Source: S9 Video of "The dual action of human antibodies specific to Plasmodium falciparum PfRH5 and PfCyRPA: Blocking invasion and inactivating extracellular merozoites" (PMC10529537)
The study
The authors film live cultures of the human malaria parasite Plasmodium falciparum (clonal 3D7 line) with human red blood cells, in the presence of antibodies against two parasite proteins, PfRH5 and PfCyRPA. They follow merozoites, the small forms released when a mature parasite stage (schizont) ruptures its host red cell. An antibody against Ebola virus serves as the control in other movies.

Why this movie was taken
It shows one schizont releasing merozoites with the Fab fragment (single antigen-binding arm) of the anti-PfCyRPA antibody Cy.007, at 400 µg/mL. Other movies use a lower dose, the whole antibody or other antibodies. Single greyscale panel with no fluorescent marker described; the exact optical mode is not stated. The printed clock runs from -3.00 to 607.80 s; what defines time zero is not stated. Playback is 10x live speed. No scale bar is visible in the two frames seen.

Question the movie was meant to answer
With this Fab present, how do the released merozoites interact with nearby red cells, and does their own appearance change over about 10 min?

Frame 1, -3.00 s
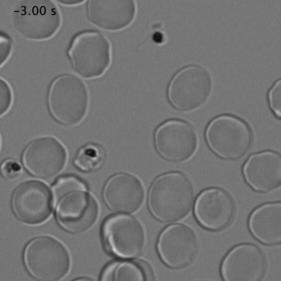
The system is the handover of a malaria parasite from one red cell to the next. A mature schizont packs its daughter merozoites around a residual body holding haemozoin, the crystalline waste of haemoglobin digestion, then ruptures the vacuole and host membranes to free them. In other live studies, a merozoite attaches, deforms the red cell, reorients its apex and enters within about a minute, and the invaded cell commonly turns spiky for a while. PfCyRPA acts in a complex with PfRH5, which binds basigin on the red cell. When antibodies block PfRH5-basigin, merozoites still attach and dent red cells strongly, but do not enter, and the cells stay free of spikes (PMC4344246). Cy.007 Fab can occupy PfCyRPA but, having one arm, should not crosslink merozoites as a whole antibody might. The film therefore tests which steps survive and whether the blocked merozoites themselves change.

No release is visible yet. Two compact, granular bodies each hold a dense pigment clump; the one with pale, lobed contents inside a rounded rim is probably the intact schizont about to rupture. A third pigment clump has almost no cell around it, perhaps a remnant of an earlier rupture. Most neighbouring red cells are smooth and appear uninfected, but one already holds small flecks, possibly an early parasite, and a few are already angular or scalloped, one strongly. Neither feature can later be credited to these merozoites.

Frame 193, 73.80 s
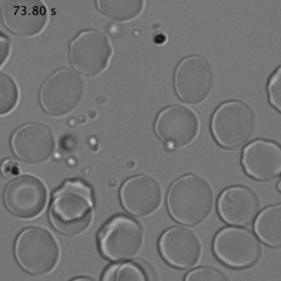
The schizont has ruptured, confirming the earlier guess. Its contour is intact at -0.6 s and open at 0.6 s, with separate merozoites already outside, so release takes about a second, as expected when proteases have weakened the enclosing membranes. Dispersal is slow: the merozoites spread over the next minute, probably by diffusion and fluid drift. The haemozoin-bearing residual body lingers nearby, blurring as it leaves focus. Cy.007 Fab does not prevent egress here.

Merozoites reach red cells within seconds. The oval cell is touched at its lower rim at about 13 s and again, by several at once, between 26 and 33 s, and sheds them all. The nearest round cell carries one on or across its rim from about 35 to 50 s and is touched again between 54 and 73 s. At 57 to 58 s its margin shows a flattened, creased stretch that is gone by about 62 s, either a shallow dent or a merozoite overlapping the edge. Another merozoite now sits at the lower edge of a more distant cell. None causes the deep, wrapping deformation that usually precedes entry, and none enters. The scalloped cell keeps the spikes it had before rupture, so they owe nothing to these merozoites. Bright and dark merozoites probably differ in focal height, so their own change cannot yet be judged.

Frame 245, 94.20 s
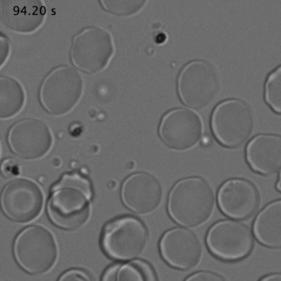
The freed merozoites are still meeting red cells without visibly committing to one. The merozoite at the lower edge of the distant cell separates from it by 77 s, returns, lies within its outline at about 85 s, then reappears at the rim, crosses the outline again at 92 to 93 s and by 94 s sits in the gap beside the neighbouring cell. It therefore passed over or under the cell rather than entering it, and both cells stay smooth. Such reversible contact suggests weak or no adhesion, carried by Brownian motion and fluid drift. Merozoites blocked only at PfRH5-basigin still dent red cells strongly (PMC4344246), so contact this slight is not the signature of a block at that step alone, and many unblocked merozoites also fail after weak contact.

Other merozoites reach the crenated cell's upper margin, but its spikes predate them. Two dark merozoites barely move while bright ones wander, so some have probably settled on the glass, and individuals switch between bright and dark with height. No lasting change in the merozoites themselves is evident. The residual body has come back into focus, its haemozoin still held together, and no merozoite clump has formed.

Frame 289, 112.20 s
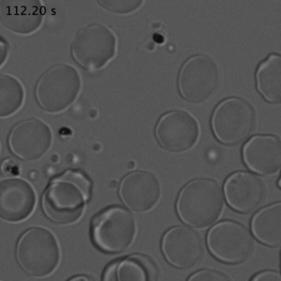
The merozoites keep making brief contacts that come undone, so the reversible pattern now extends beyond one parasite. The merozoite in the gap between the two distant cells drifts into open medium and touches neither by 112 s. Another meets the oval cell near the residual body at about 104 s and is off it again by 106 s. A third lies at the edge of a round cell at about 110 s and is gone about two seconds later. None leaves a visible dent or spikes, as expected if contacts are glancing or adhesion is weak. A block confined to the PfRH5 step would be expected to spare denting, so what holds these merozoites back so early cannot be told from this film alone.

A merozoite has just reached the lower edge of the already angular upper cell, and its outcome is open. The crenated cell stays as scalloped as it was before rupture while merozoites come and go at its upper margin. Several dark merozoites barely move, now including one beside the bare pigment clump, supporting settling on the glass. The merozoites remain small and unclumped.

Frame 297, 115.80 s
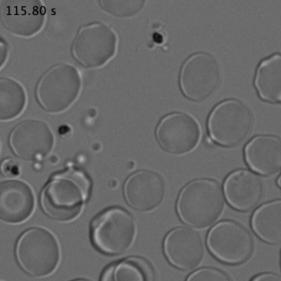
The merozoites keep meeting red cells, and several contacts begin within these few seconds, but none yet progresses to visible dent or entry. Two separate merozoites move to the lower margin of the smooth cell beside the residual body. By 116 s one lies just within that cell's outline and the other just outside it. Because the cell stays smooth, the first is more likely above or below it than inside. The merozoite that was in open medium has reached the rim of the right-hand distant cell by 113 s and is still there, too briefly to prove attachment.

Another merozoite comes into focus and meets the crenated cell's uppermost point, but that projection was already there, so it is not a response to the parasite. The contact on the angular cell ends without a new dent, as its merozoite fades from that edge. These merozoites move and touch freely, but they stall before the denting that should precede a PfCyRPA-dependent step, so their failure cannot yet be assigned to Cy.007 Fab. The paired merozoites were apart moments earlier, so they are not evidence of clumping.

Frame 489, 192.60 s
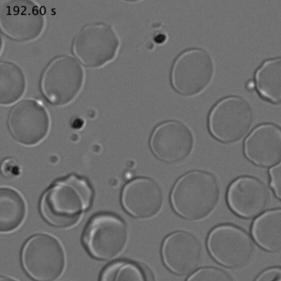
The merozoites go on colliding with red cells and leaving them, now about three minutes after egress, with no visible entry. The one at the right-hand distant cell moves repeatedly in and out of its outline from about 117 to 151 s, drifts free by 155 s, lingers between that cell and the scalloped cell at the edge, and now lies beside the latter, which was angular beforehand. The oval cell carries a merozoite within its outline at 119 to 122 s and through most of 131 to 157 s, none at about 167 s, then one again, yet stays smooth, so these are probably above or below it. Merozoites also lie over the crenated cell between about 117 and 137 s and leave without changing its spikes. Long residence with so much wandering points to loose contact, not a junction.

Another dark merozoite appears beneath the residual body by 163 s and stays. It and six others, one of them beside the bare pigment clump, hold position while red cells drift past, strengthening the case for attachment to glass. Settling removes invaders from the pool, and other work shows that free merozoites stay invasive only briefly. Neither clear swelling nor clumping is visible. No step specific to Cy.007 Fab can be picked out.

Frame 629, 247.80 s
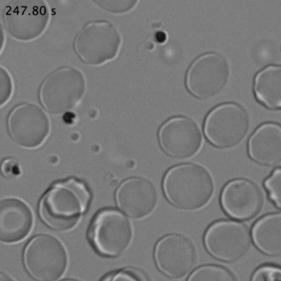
About four minutes after egress, the merozoites still touch red cells without visibly entering them. The oval cell carries one within its outline or on its rim through most of this interval, at the lower end, the upper rim, mid-face and finally the lower edge. This wandering, with no dent or spikes, argues against entry or a tight junction. It is probably one merozoite roaming over the cell, loosely adherent or merely resting there by gravity, though exchange between merozoites cannot be excluded.

Another leaves the scalloped edge cell at about 197 s, returns to its margin from about 212 to 226 s, then drifts off and blurs as it leaves the focal plane. A third crosses the margin of the smooth cell, lies within its outline until about 217 s and is back in open medium by 230 s. The contact is loose and without commitment. Cy.007 Fab may prevent the later steps, but these merozoites do not visibly reach them, and they are also ageing.

The seven dark merozoites hold position, small and round, while the tumbling residual body reaches the oval cell. No clumping or clear swelling appears.

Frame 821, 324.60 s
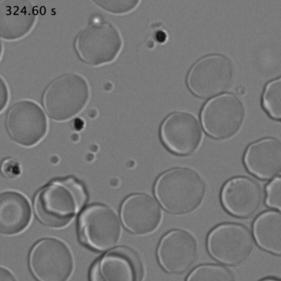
The supply of mobile merozoites is shrinking as at least one more settles, still without visible entry into a red cell. A bright merozoite comes down beside a settled one at about 274 s. By 299 s a dark merozoite, probably the same one, lies almost touching that neighbour, and the pair stays together through 325 s. Another changes from bright to dark between the oval cell and open medium and is still dark at 325 s, but it keeps moving, so it has only dropped through focus. A lone pair could reflect adhesion or chance settling, so it is weak evidence for clumping.

The oval cell has lost its merozoite by 261 s and remains smooth, confirming that the long contact was reversible. The angular upper cell has one at its upper margin from about 286 s, which repeatedly steps off and returns and is there again at 325 s. That looks like chance return or very loose tethering, and the pre-existing irregularities prevent scoring a dent. Another only briefly meets a distant cell. The settled merozoites stay round without clear swelling.

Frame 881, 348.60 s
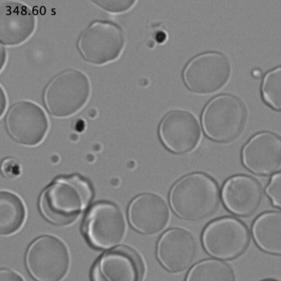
The merozoites are still making and breaking contact with red cells almost six minutes after egress, without visible entry. The one on the angular upper cell slides from rim to mid-face by 333 s, returns to the upper rim at 340 s and is off the cell just above it by about 343 s, leaving that cell no more distorted than before. Roaming and release argue against a tight junction, as with the oval cell. Another reaches the red cell under the clock and lies within its outline from 341 s, probably above or below it, while a third approaches the scalloped edge cell.

The dark merozoite near the oval cell roams in open medium, brightening for several seconds from about 334 s before darkening again, so darkness alone does not mean attachment to glass. Eight others do stay put. The settled pair separates slightly, weakening the case for clumping. No clear swelling appears. Contact that dents nothing says little about which later step Cy.007 Fab might block, and ageing now adds to the uncertainty.

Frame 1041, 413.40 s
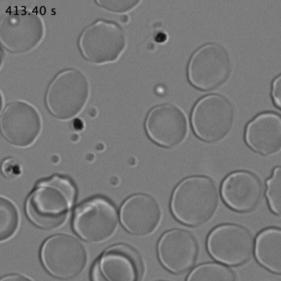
The merozoites continue to exchange between medium, red cells and glass nearly seven minutes after egress, still without visible entry. One meets the upper rim of the left-hand distant cell at about 370 s, touches it again at about 379 s and is in open medium by 383 s, leaving the cell smooth. Another hovers between the angular cell and its upper neighbour from about 357 s, touching the angular cell's upper edge between 359 and 367 s without leaving a lasting dent. A dark merozoite, probably the same one, then holds position there from about 385 to 413 s while the neighbouring cell shifts, so it has probably settled on the glass rather than bonded to either cell.

The red cell under the clock again carries a bright merozoite within its smooth outline. Its brightness suggests it lies above the focal plane, though this cannot settle which surface it is on.

The eight merozoites already settled remain small and round, about 1.3 µm across judged against the red cells, and the close pair stays separate. The lack of entry still fits an effective Cy.007 Fab, but merozoite ageing now weighs more heavily.

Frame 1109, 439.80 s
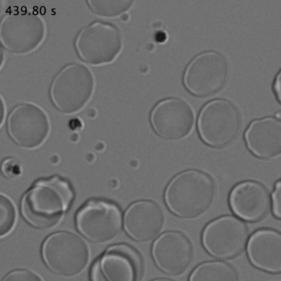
The merozoites are still sampling red cells without holding on, more than seven minutes after egress. The cell under the clock carries its bright merozoite within its outline through about 427 s, shows it only at the rim at 429 s and then loses it. It stays smooth, so that long association was also reversible. The free merozoite wanders toward the upper residual pigment, then turns from bright to dark between 437 and 440 s. It has dropped through focus, but darkness alone does not show that it has stuck. Another bright merozoite comes into view near the right edge by 424 s and hovers at the rim of the edge cell, fading in and out, with its outcome open.

The oval cell drifts off the residual body, which stays put, so their contact was not firm adhesion. Most settled merozoites barely move and remain small, round and unclumped. The absence of entry would fit Cy.007 Fab blocking invasion, but in ageing merozoites that make only slight contacts it adds little new proof.

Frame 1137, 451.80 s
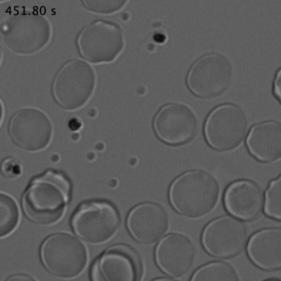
The merozoites are still cycling between medium and red cells, and none has been captured by either a cell or the glass in these seconds. The free merozoite near the upper pigment brightens again at about 442 s, wanders below that pigment, then fades to dark by 449 s. Its return through focus is what an unattached cell jostled by Brownian motion and drift would do, so the mobile pool is not shrinking here.

The merozoite at the rim of the right-hand edge cell is no longer visible there, and that cell shows no new dent. A bright merozoite reaches the left side of the cell under the clock by 448 s, crosses within its outline and lies near its rim at 452 s, while the cell stays smooth. Whether this is the earlier visitor is unknown.

The settled merozoites hold position as red cells drift, small, round and unclumped. Weak, reversible contact without denting could reflect ageing as readily as Cy.007 Fab.

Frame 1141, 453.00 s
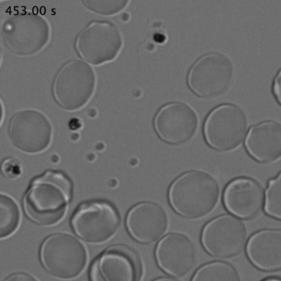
Little happens in this 1.2 s, but it separates the free merozoites from the settled ones. The merozoite below the upper pigment moves by roughly 1 µm, judging by a typical red cell diameter of 7 to 8 µm. That is about what Brownian motion would give a body this small, so neither active movement nor strong flow is needed to explain it. The dark merozoites on the presumed glass plane shift much less, and the close pair keeps its spacing, which fits adhesion to the glass.

The bright merozoite on the cell under the clock moves inward from the rim while the cell drifts slightly the other way. The cell shows no dent and stays smooth, so the parasite is probably sliding above or below it rather than entering. The angular cell's outline changes slightly with no merozoite on it, probably as it rocks. This interval adds no new evidence for Cy.007 Fab blocking, and the merozoites stay small, round and unclumped.

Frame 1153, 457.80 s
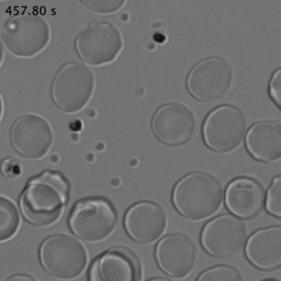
The merozoite on the cell under the clock is still moving over it without committing. It keeps within the outline and shifts less than 1 µm further from the rim, while the cell shows no dent or spikes. It is probably resting on or below the surface, held weakly if at all.

The free merozoite below the upper pigment wanders as much as 1 µm between images and fades, as expected for Brownian motion taking it out of focus. One merozoite counted as settled, above the folded cell, also wobbles by about 0.3 µm and becomes slightly fainter, while its neighbours hardly move. Having kept its place for minutes, it is probably tethered to the glass by a small or loose contact.

The angular cell's upper edge flattens and then changes again with no merozoite visible there, supporting rocking or flexing rather than a response to a parasite. No merozoite visibly swells or clumps, so the case for Cy.007 Fab blocking is unchanged.

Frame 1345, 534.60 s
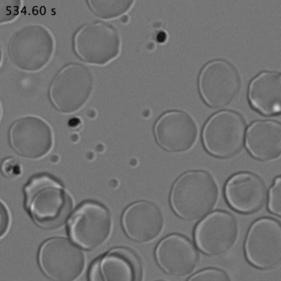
Nearly nine minutes after egress, another free merozoite has probably settled. It drops from open medium to a spot beside the nearest round red cell by 471 s, then holds there through 535 s while that cell shifts around it. This fits adhesion to the glass rather than to the red cell, which stays smooth. About ten merozoites now hold fixed places, including the faint one above the folded cell, which wobbles slightly as if loosely tethered.

A few stay mobile. The cell under the clock has its merozoite within its outline until about 465 s, then only a blurred one at its rim, and none by about 483 s; it remains smooth, another reversible contact. From about 528 s a bright merozoite moves over the lower part of the right-hand edge cell, but that cell was angular before it appeared. The crenated cell shifts over its smooth partner without a visible merozoite, so its spikes still do not indicate invasion.

The settled merozoites neither visibly swell nor clump. The continued lack of entry fits Cy.007 Fab acting, but settling and ageing make these late failures weak evidence.

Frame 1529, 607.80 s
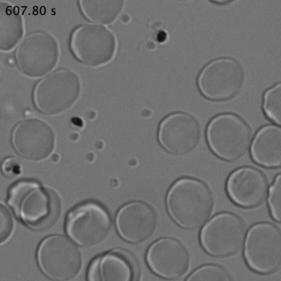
Ten minutes after egress, the film ends with merozoites on the glass or drifting, and none visibly inside a red cell. A bright merozoite lies over the right-hand edge cell until about 549 s, is in the gap below it at 554 to 559 s and gone by 563 s. Another crosses the former clock cell at about 548 and 560 s, then from about 570 s moves between that cell and one newly drifted in beside it, staying in or near their gap. Neither contact leaves a dent or new spikes.

About ten dark merozoites hold position while red cells drift past, and the close pair does not clump. Those that settled early keep a round outline about 1.3 µm across, with no spreading, lobes or threads, so they show no sign of transforming outside a host cell. Two or three have become fainter, probably through small height changes, though subtle alteration cannot be excluded. A faint beaded strand drifts in at about 540 s and fades; it is unidentified. The crenated cell stays scalloped, and the angular upper cell now looks rounder without a merozoite on it.

Overall, Cy.007 Fab permits egress, dispersal and contact. The absence of entry fits a Fab that blocks invasion, but contacts that hardly dent the red cells cannot show which step failed, and one uncontrolled schizont cannot prove the cause.

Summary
A mature *P. falciparum* schizont ruptures to free its merozoites, each of which must attach to a new red cell, deform it, form a tight junction and enter. PfCyRPA works with PfRH5 before that junction forms. Here the schizont ruptured between -0.6 and 0.6 s and released a dozen or so merozoites, leaving its haemozoin in a residual body. The merozoites then scattered slowly, probably by Brownian motion and fluid drift.

From about 13 s they repeatedly met red cells. Some contacts lasted seconds; the oval cell carried one or more merozoites, off and on, from about 119 to 248 s, and none by 261 s. One red cell showed a brief shallow crease at 57 to 58 s. The followed contacts ended without visible entry, deep dents or new spikes. Meanwhile merozoites settled, probably on the glass: seven by 193 s and about ten from 475 s to the end, while red cells drifted past. A few stayed mobile. No lasting clump formed.

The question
With the Fab present, merozoites dispersed and touched red cells reversibly, with no visible entry (115.80, 348.60 and 451.80 s). The settled merozoites stayed round and about 1.3 µm across, without swelling or spreading (192.60 to 607.80 s). In the study's Cy.009 movie, by contrast, free merozoites turn into irregular, threaded forms from about 4 min. In the control-antibody movie one merozoite enters a red cell in about a minute, yet those left outside also stay compact, so an unchanged form is not by itself an effect of the Fab.

The movie answers the question partly. Lack of entry fits blocking by Cy.007 Fab. However, merozoites blocked at PfRH5-basigin still dent red cells strongly (PMC4344246), and the whole-Cy.007 movie shows strong denting; here contacts barely dented cells. The failed step therefore cannot be named, and one schizont cannot separate the Fab from ageing or ordinary failure. Shallow dents or fast events could be missed.

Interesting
1. One red cell beside the schizont was scalloped before rupture and stayed so for ten minutes, while merozoites touched it and left. Its spikes are therefore not a response to them; pre-existing stress is likely, though its cause is unknown. A calcium dye and a count of such cells before egress would test it.

2. Most merozoites ended up holding position, two of them beside pigment remnants, while red cells moved past. Their surface may stick to glass more readily than to red cells, shrinking the invading pool. The control movie shows settled merozoites too, so the Fab need not cause it. I am fairly confident of settling, less so of adhesion. Gentle flow, passivated glass and height-resolved imaging, with and without Fab, would test this.

3. A second compact, pigmented parasite, much smaller than a red cell, stayed intact and in place for ten minutes. It may be immature, arrested, dying, or a leftover from earlier egress. Its persistence is clear, its identity uncertain. Longer filming with DNA, membrane and viability dyes would tell.

